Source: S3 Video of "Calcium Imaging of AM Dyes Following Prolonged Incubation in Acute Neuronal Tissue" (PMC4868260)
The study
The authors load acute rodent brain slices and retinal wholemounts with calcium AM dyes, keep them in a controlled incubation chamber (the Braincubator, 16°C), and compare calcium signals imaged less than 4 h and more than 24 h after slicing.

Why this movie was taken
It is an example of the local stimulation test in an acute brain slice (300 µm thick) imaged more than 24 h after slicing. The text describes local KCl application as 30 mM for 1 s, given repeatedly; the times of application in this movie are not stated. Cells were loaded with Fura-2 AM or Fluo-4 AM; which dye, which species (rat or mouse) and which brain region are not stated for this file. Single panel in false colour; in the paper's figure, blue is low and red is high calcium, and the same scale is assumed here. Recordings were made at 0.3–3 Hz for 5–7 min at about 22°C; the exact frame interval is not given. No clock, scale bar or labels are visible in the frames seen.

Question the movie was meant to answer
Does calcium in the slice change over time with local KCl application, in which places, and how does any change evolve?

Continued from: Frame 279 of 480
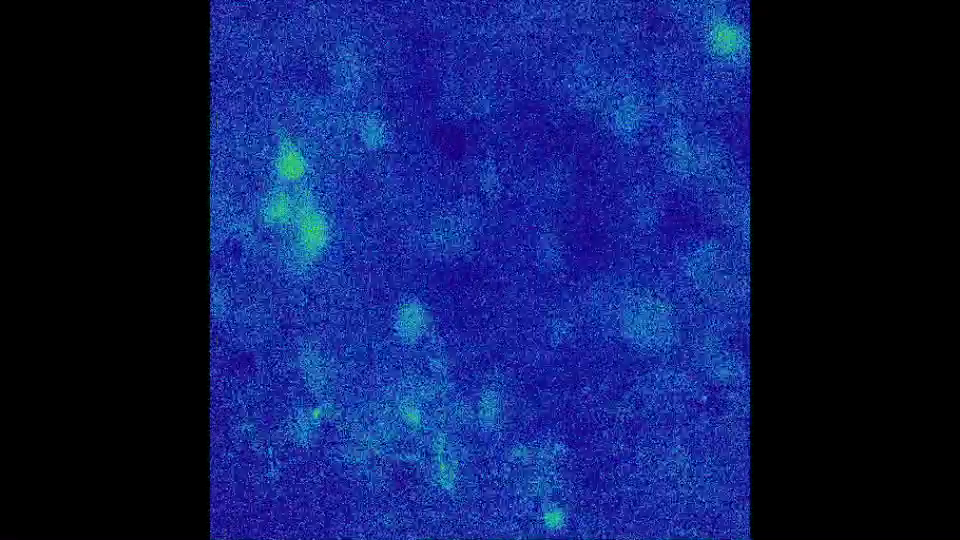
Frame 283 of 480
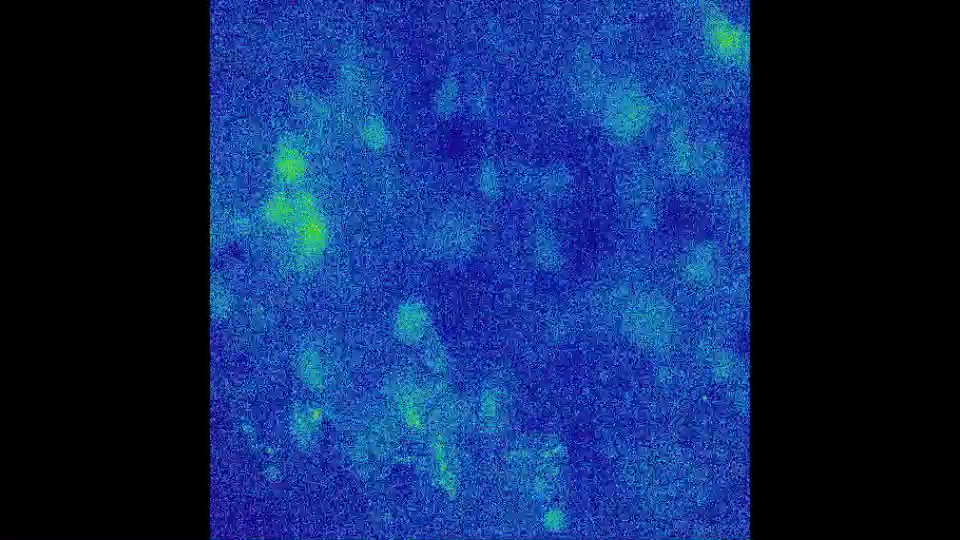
The second response is now in its slower phase: calcium in the leading cells climbs only a little further, while weaker cells and neuropil are recruited, as in the first response. The column and upper-right-corner soma still gain signal, so entry or release still exceeds clearance, but by a smaller margin. An oval soma in the lower left emerges steadily from a diffuse glow, the upper-right soma strengthens, and several faint upper-central and right-hand cells follow. About nine intervals have passed since the first cells rose, roughly 6–8 s if the file is one 5–7 min recording, so lingering potassium, transmitter or store release probably adds to a single 1 s puff.

A curved strand running down from the cell below the column becomes clearer, possibly its dendrite filling with calcium, though the elongated cell also sharpens, so focus may contribute.

The upper-central dark patch stays below the neuropil. The lower-edge soma also stays level although nearby neuropil rises slightly, which makes delayed potassium a weaker explanation; incomplete recovery of its channels or stores, or a different puff reach, remains possible.

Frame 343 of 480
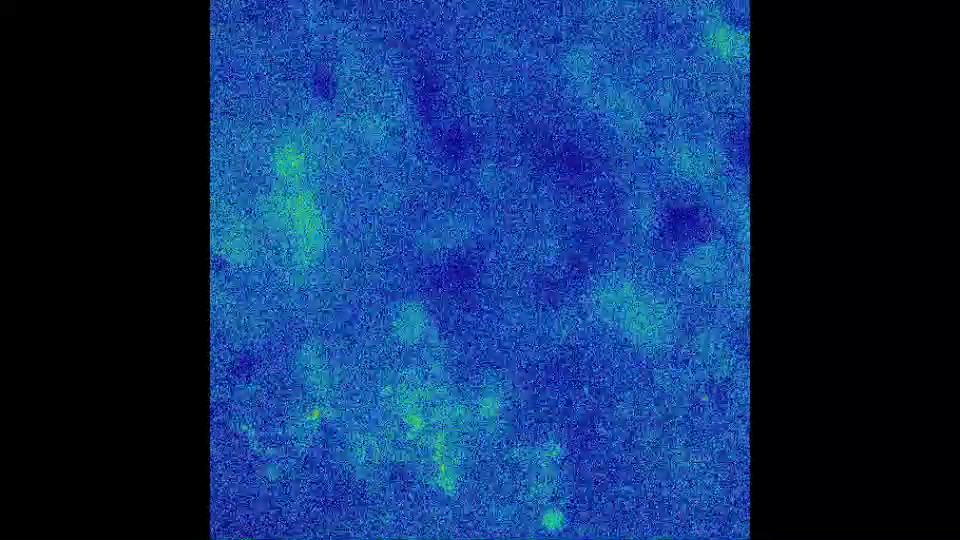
The second response goes through the whole slice and then clears, repeating the first one's course. Neuropil calcium climbs broadly from frame 283, peaks near frame 302 and falls from then on; the column peaks over frames 303-313. The neuropil peak comes about 28 frames after onset, close to the first response's 30 and roughly 18–25 s if the file is one 5–7 min recording. Lingering potassium and released transmitter probably recruit the network in much the same way. The neuropil rises with no clear front, so a spreading depolarisation has no specific support.

Two kinds of recovery return. The column, the cell below it and the upper-right soma decline gradually. Other cells fire briefly on top of the slow rise: the rounded soma near frame 290 and again near 301, the upper-central soma and the cell above it over about 293-305, that upper cell again at 314-315, and left-edge cells near 297. Most are soon darker than their surroundings while the column is still near its peak, which scattered light or a lamp change would not explain; they probably clear calcium fast. Late in the decline, part of the column flares at frames 338-340.

By frame 343 the neuropil and a large body to the right still sit above their frame-283 levels, so clearance is incomplete. The lower-edge soma, which saturated the first time, gains only a little, latest near frame 320, and no more than the neuropil around it, perhaps because its channels or stores have not recovered.

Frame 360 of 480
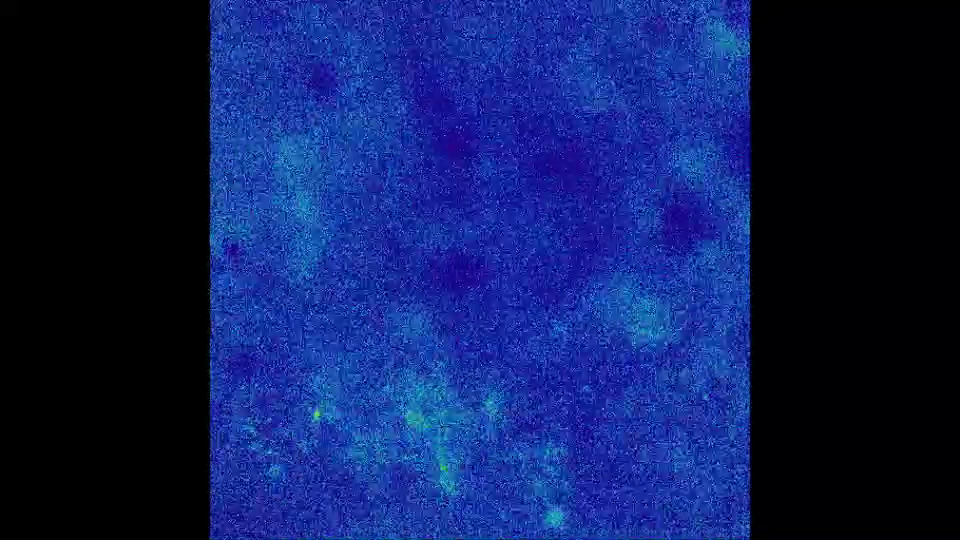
The slice keeps clearing the second calcium load. Over these 17 intervals, roughly 11–15 s if the file is one 5–7 min recording, the column falls steadily, most steeply before about frame 354, and its contrast with the neuropil shrinks too. Pumps, sodium–calcium exchange and ER uptake are probably removing calcium faster than it enters. The cell below the column and the soma in the upper right corner fade alongside it. The neuropil also sinks, but the compact spot and elongated cell in the lower tissue dim proportionally less, so bleaching or a lamp drift cannot explain the whole decline.

Clearance rates differ between cells. A small cell beside the column's lower end, briefly raised at frame 343, drops below the neuropil by about frame 346 and stays dark, like the other abruptly recovering cells. The large body to the right loses mainly its upper-inner part; the rest persists, so it may be two overlapping cells or one slow to clear.

Parts of the column were darker than the neuropil before this response but remain slightly above it, so recovery is unfinished. No new response has begun.

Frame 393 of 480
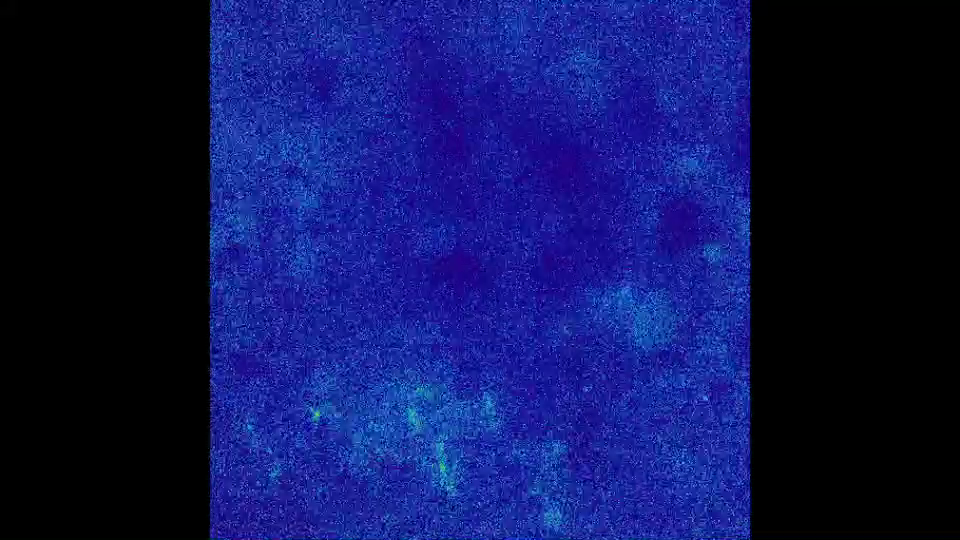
The slice nearly completes its recovery from the second response, while one cell fires on its own. The column's calcium keeps falling and its cells clear at different rates: the upper part fades into the neuropil first, the middle body still stands out at frame 382, and by frame 393 only faint traces remain. The upper-right-corner soma fades unevenly, faint by about frame 377 but briefly clearer near 384. The elongated cell stays distinct, so bleaching alone is unlikely to explain these losses, though it may contribute to the slow neuropil dimming.

A rounded cell lights up in the lower part of the dark upper-central patch, above its resting level over about frames 378-386 and brightest near 382. The transient lasts some eight frames, roughly 5–7 s if the file is one 5–7 min recording. This is the site that rose alone near frame 197 and twice in the first response. Repeated firing followed by full clearance fits low resting calcium, not dye loss. No neighbours join, so spontaneous firing or store release is likelier than a KCl puff.

The lower-edge soma dims late, through clearance, dye loss or slight defocus.

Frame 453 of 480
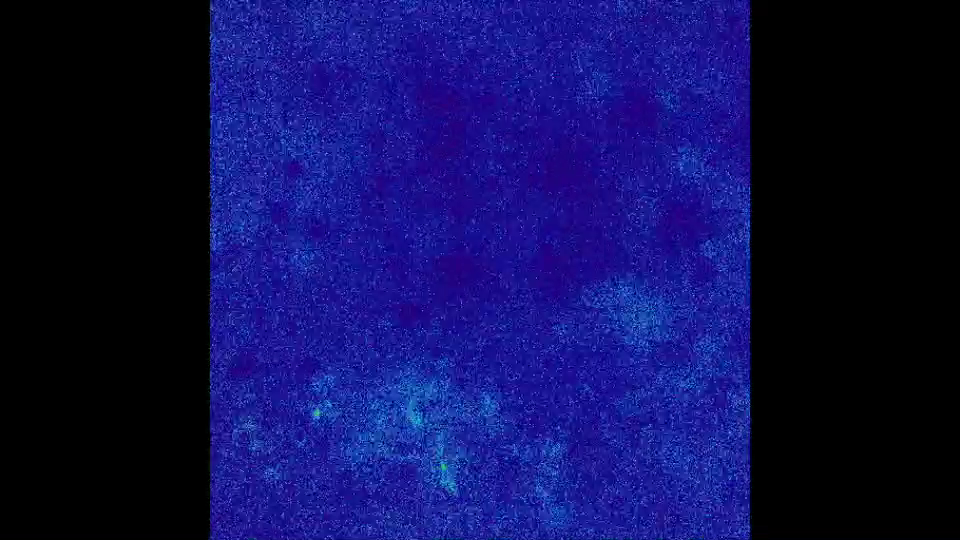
The slice completes its recovery from the second response, and three separate cells fire one after another. In the column, three round patches turn darker than the neuropil by about frame 433 and stay so, much as they were before the second response. Because these cells have already lit up from darkness, this is probably calcium pumped back to a low resting level rather than dye loss.

A lower-left cell rises weakly near frame 397, then clearly over 399-402. The upper-central soma fires over 400-403, peaking at 401, and a rounded cell in the upper right stands out from 401, brightest at 402-403, with a weaker rise beside it. The first two are dark again by about frame 405; the upper-right cell fades more slowly, to near the neuropil by about 416-423. The upper-central and upper-right cells also rose within a few frames of each other near 197, so they may be connected or share an input, though two coincidences could be chance. The column and neuropil do not join, which fits spontaneous firing or store release better than KCl.

The lower-edge soma sinks almost into the neuropil, whereas the compact spot, elongated cell and large right-hand body persist but dim. This widespread, slow dimming could include bleaching or dye loss, although the neuropil remains above its level at the start. No third coordinated response appears.

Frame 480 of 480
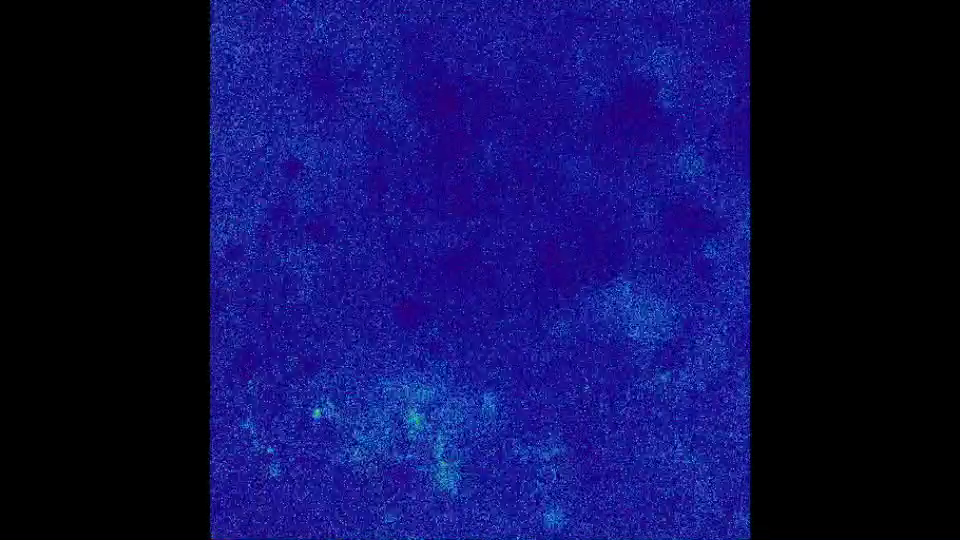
The slice ends at rest, with a few cells still raising calcium on their own. From about frame 458 a rounded patch in the upper right and a strand-like neighbour rise together, are clearest at 462, weaken by 467 and are nearly gone by 471. The site matches the pair near frame 403 and that near 199, so the same cells seem to fire or release stores repeatedly, at irregular intervals.

At frame 469 a lower-left cell, darker than the neuropil just before, lights up, peaks at 471 and is dark again by about 474, within some 3–5 s if the file is one 5–7 min recording. It is the cell that fired near frame 400. Such brief, local transients again point to loaded cells with low resting calcium and working clearance. Neither event spreads, so a KCl puff is unlikely. In the last two frames the rounded soma begins to lighten, but the movie stops before it shows whether this is another transient.

A small lower-edge soma, probably the strong first responder, stands out slightly more from about frame 467; renewed calcium entry or a focus shift could explain it.

The neuropil ends above its level at the start, so the calcium load is not fully cleared or the dye signal has crept up; bleaching does not dominate. Overall, many of these aged cells twice raised and cleared most of their calcium together, probably after KCl, but without marked puff times that link stays inferred.

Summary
The slice twice raises calcium in many cells and then clears most of it, more than 24 h after slicing. Probably each time KCl depolarises the membranes and calcium channels open. Released transmitter, ER stores and astrocytes may prolong the rise, while pumps, sodium–calcium exchange and the ER remove calcium.

The slice rests until about frame 65, apart from transients in one lower-edge soma. Distant somata rise by 66, the column at 67, then weaker cells and neuropil, which peaks near 96 and declines from about 100. Some cells drop abruptly by frames 91–108, and several fire again near 100–110; others fade slowly. The lower-edge soma is slowest, falling until about 225.

A second response begins at frames 274–276, and its neuropil signal peaks near 302. Dark-resting cells again fire briefly around 290–305. Most cells have nearly recovered by 393 and the column's cells are dark again by 433. Isolated cells also fire or release stores near frames 156, 195–199, 382, 397–403, 462 and 471. At 480 the neuropil is near rest but still above its starting level, by roughly a tenth of the peak rise on the colour scale, so clearance is incomplete or the dye signal has crept up; bleaching does not dominate.

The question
The movie answers this partly. It clearly shows calcium changing over time: two coordinated rises (frames 66–96 and 274–302), each followed by recovery. The same sites lead both times: the soma below the column, the column and the soma in the upper right corner; neuropil and weaker cells follow later. Frames 1, 80 and 199 show rest, response and near recovery; frames 276, 343 and 480 show the second cycle. Their repeated, similar course fits repeated KCl, but the puff times and pipette position are unmarked, so cause and local reach remain inferred. If the file is one 5–7 min recording, a frame lasts about 0.6–0.9 s and the two onsets are roughly 2–3 min apart. Without an exact time base, calibration or cell markers, the movie gives no absolute concentrations or cell types; in slices loaded with Fluo-4 AM, slow, large signals are often glial (PMC11727817). It also cannot compare this slice with one under 4 h old.

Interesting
First, the lower-edge soma reaches the top of the scale in the first response but in the second gains only a little, late, and no more than the neuropil around it. The failure is fairly certain. Its cause could be channel inactivation, empty stores, overload damage or a different puff reach. Varying the puff interval, then applying caffeine and a viability dye, would separate these.

Second, several cells rest darker than the neuropil, light up for a few frames and return to dark. One upper-central soma does so five times or more, twice (near 197 and 401) within a few frames of an upper-right cell. I am confident that they hold dye, and moderately confident that they are intact with low resting calcium. Principal neurons reportedly rest at lower calcium than astroglia (PMC11727817), so these may be neurons. Tetrodotoxin, calcium-channel block and store depletion, with patch recording, would show whether they spike or release stores.

Third, the neuropil peaks roughly 28–30 frames after each onset, long after a 1 s puff if one was given. In the paper's glutamate movie, discrete somata jump within a frame or two with little neuropil rise, so this slow recruitment is not a general result of local application, though slice and stimulus both differ. Slow potassium diffusion, transmitter recruitment, astrocytes or out-of-focus light could explain it; spreading depolarisation is less supported because no clear front crosses the field. Potassium electrodes, field-potential recording, glutamate-receptor blockers and an astrocyte marker would help.

